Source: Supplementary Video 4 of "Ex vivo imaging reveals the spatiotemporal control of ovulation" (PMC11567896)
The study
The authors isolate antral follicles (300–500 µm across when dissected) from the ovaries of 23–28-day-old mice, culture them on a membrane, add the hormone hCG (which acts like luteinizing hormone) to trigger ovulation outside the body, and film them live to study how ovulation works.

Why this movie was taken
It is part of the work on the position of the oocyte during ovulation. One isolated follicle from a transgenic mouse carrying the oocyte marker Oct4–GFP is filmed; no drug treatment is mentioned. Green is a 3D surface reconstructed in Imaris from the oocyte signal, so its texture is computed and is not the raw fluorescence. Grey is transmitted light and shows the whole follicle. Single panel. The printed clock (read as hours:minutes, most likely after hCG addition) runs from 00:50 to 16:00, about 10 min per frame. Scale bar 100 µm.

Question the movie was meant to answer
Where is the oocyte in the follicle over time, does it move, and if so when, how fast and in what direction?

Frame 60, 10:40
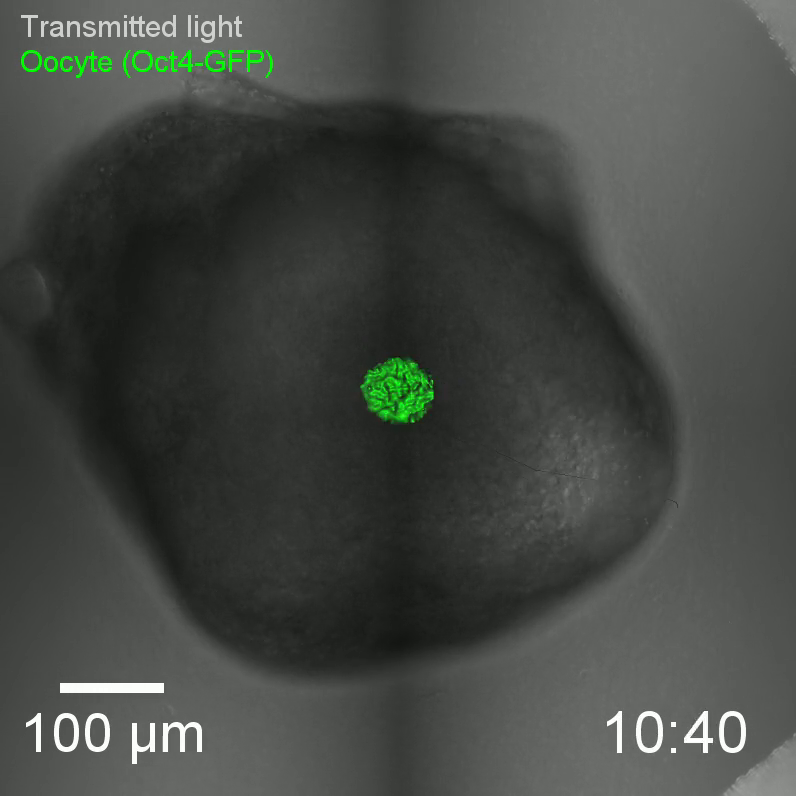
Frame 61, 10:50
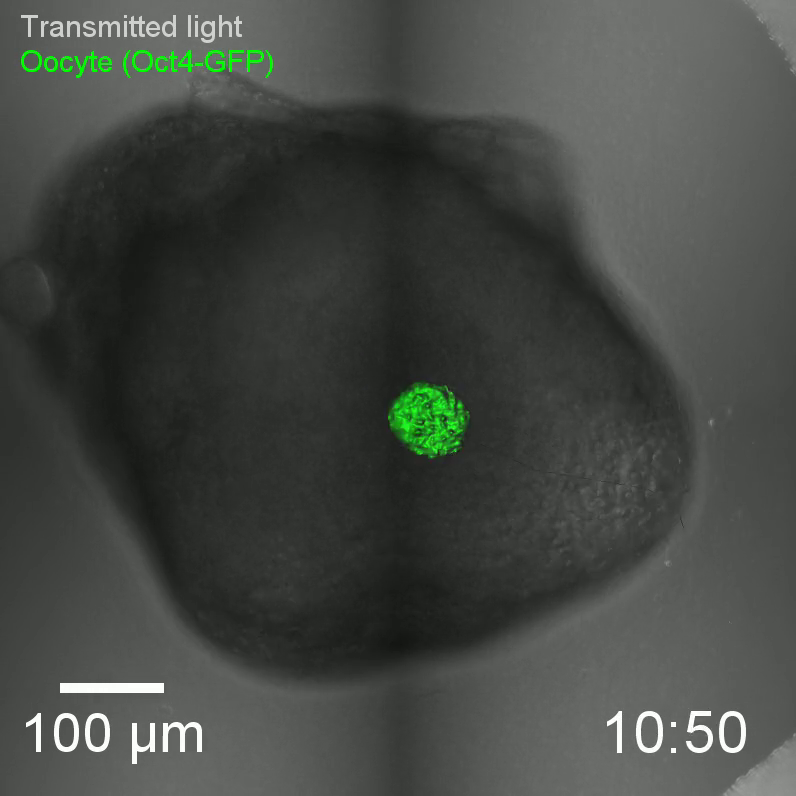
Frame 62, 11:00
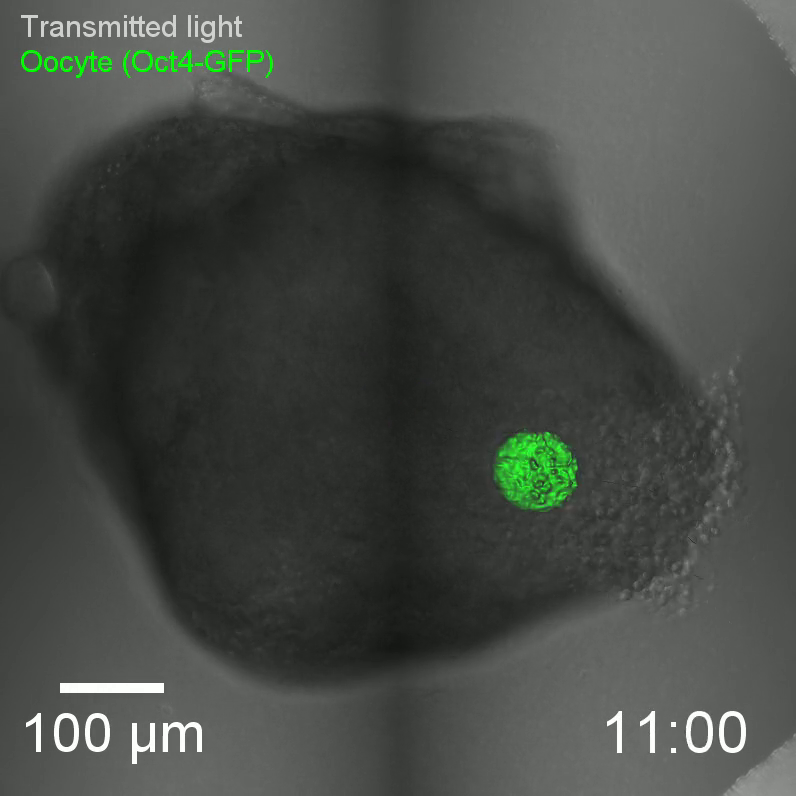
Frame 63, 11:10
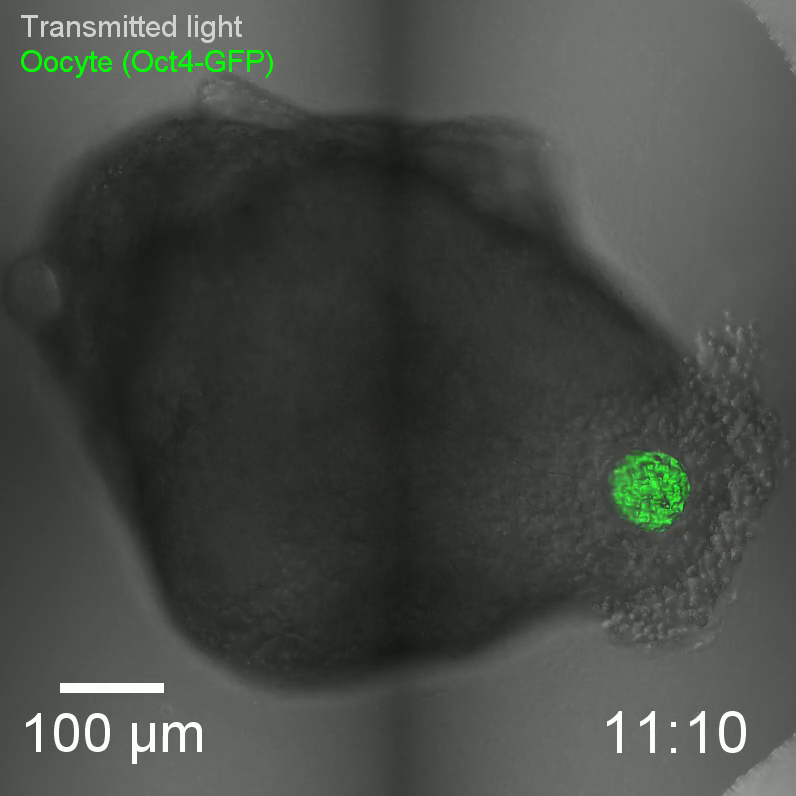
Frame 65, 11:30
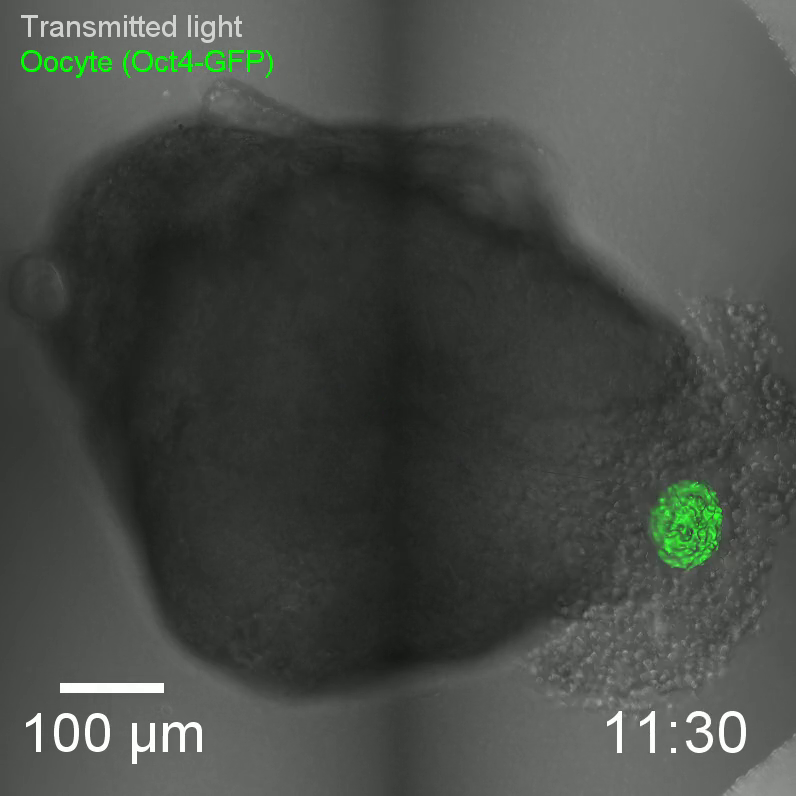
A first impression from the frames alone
The oocyte accelerates toward the corner before a break is visible. Frames show the oocyte reversing and moving about 25 µm by 10:40, then about 40 µm by 10:50 while the wall still looks continuous, then about 110 µm by 11:00 when cells are outside. Grainy tissue ahead of it shifts the same way. Contents therefore stream inside the follicle before visible opening. Either a yielding wall lets pressure drive internal flow, or an invisible fluid leak has already opened; fluid leakage before cell exit was seen in another follicle of this study. The step-like rise in speed could mark the true moment of wall failure better than the visible tear.

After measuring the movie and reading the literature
Egg starts drifting before cells leave the follicle
In this isolated mouse follicle the egg turns and then makes one clearly faster 16 µm move towards the bulging side in the ten minutes before cells are plainly outside, part of a final-hour ramp the source paper already plots for ten follicles.

At the end of ovulation the egg must travel from the middle of the follicle to a hole in its wall. The first reader saw it speed up before a break was visible and proposed that contents stream inside a closed or invisibly leaking follicle.

What cannot be tested comes first. This follicle had no fluid tracer, frames are ten minutes apart, and nothing was blocked, so leak against sealed bulging stays open.

The observation holds only in part. At 10:50 three cell-sized particles are already outside, so the 41 µm step cannot be placed before the break. The turn at 10:20–10:30 is slow: 3.9 and 6.5 µm, no faster than the 2.8–6.2 µm drift of the preceding contraction. One step remains, 16 µm from 10:30 to 10:40, well above both that drift and the quiet period (maximum 2 µm), and even at 10:40 there is a faint speck at the wall. Background and bead are steady, so the follicle is not tilting. The wall bulges 9–17 px over that step, the oocyte 16 px. The grainy tissue ahead does not measurably follow: median shifts are 0–2 px in the patches that could be matched, with a method that recovers imposed shifts in 44 of 44 patches. Only 23 and 18 of 44 patches matched, so moving, deforming tissue may have been missed.

In the other movies, 1 of 3 shows the early motion by measurement, and weakly: in Video 1 the oocyte moves about 8 and 5 µm before the first clear outside particles at 10:40. In Video 3 dextran is outside by 11:11–11:24 and cells at 11:37, when the oocyte is at the corner. Video 2 shows no clear oocyte.

The best account is the ordinary one: contraction loads the contents, the thin wall bulges and probably leaks, the oocyte is drawn that way and surges when cells break through. The leak in this follicle is inferred. That the oocyte's acceleration marks wall failure better than the tear is not supported; in the one dextran movie the leak is seen first.

The paper already reports this. Oocytes leave the centre in the final hour, in time with fluid and cellular rupture. Extended Data Fig. 9 shows this follicle and plots step size for ten, with a smaller rise before the main peak. Fig. 5 times the rupture steps and Fig. 4 the lengthening. What is left is aligning these within single follicles, shown here once. I score it low.

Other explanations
These are alternatives for what starts the early motion. Fluid leak already open: about 55%. For: published order, Video 3. Against: not visible here.
Sealed wall bulging and pulling contents along: about 30%. For: at 59→60 the wall advances about 9–17 px and the oocyte 16 px. Against: at 58→59 the wall advances about 1 px and the oocyte 7 px, and the grain stays put.
Small cellular opening already present at 10:40: about 10%. For: 2 bright outside pixels and a wall speck in frame 60. Against: no clear particle.
Rigid tilt or artefact: about 5%. Against: steady background and bead. For: apparent oocyte area rises from 3340 to 4984 px over frames 59–62, so the surface changes as the oocyte leaves the light-scattering core, and motion is XY only.
Separate claim, that acceleration marks wall failure better than the tear: about 10%; in the 1 movie with dextran the leak is seen before the oocyte reaches the corner.

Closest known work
PMC11567896 (source, opened): the nearest; same phenomenon, same follicle, n = 10. It differs only in aligning to evacuation. It cites earlier work in living rats for the separated rupture steps (not opened).
PMC12744267 (opened, keyword passages): pressure rise, wall thinning and wall stress before rupture ex vivo; no oocyte track in the passages read.
PMC11500180 (opened, keyword passages): ruptured against unruptured side ex vivo; no oocyte kinematics in the passages read.
PMC13419792 (opened, keyword passages, preprint): cumulus matrix and cell migration in rupture; no oocyte kinematics in the passages read.
PMC11473928 (abstract opening only): proteases in cumulus–oocyte complex migration.
Left as new: only the alignment of oocyte step, wall bulge and first outside cells in one follicle.

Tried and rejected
A dark line on the wall that bends at frames 60–61 is also tilted or bent in frames 40–53, so it is no leak sign. A straight profile for the wall tip jumped to bright grain at frames 59–61 and was replaced by a ray contour. Left, top and bottom outline profiles jump between edges, so whole-follicle area could not test for leakage. The first grain tracking (11 patches) was too small and I had overstated it as 'at most 2 px'; it was repeated with 44 patches and a shift control. A check's outside detections in Video 1 were mostly the drawn box, so they were recounted; that count misses the released mass at frame 61. Video 1 oocyte tracking fails at frame 61.

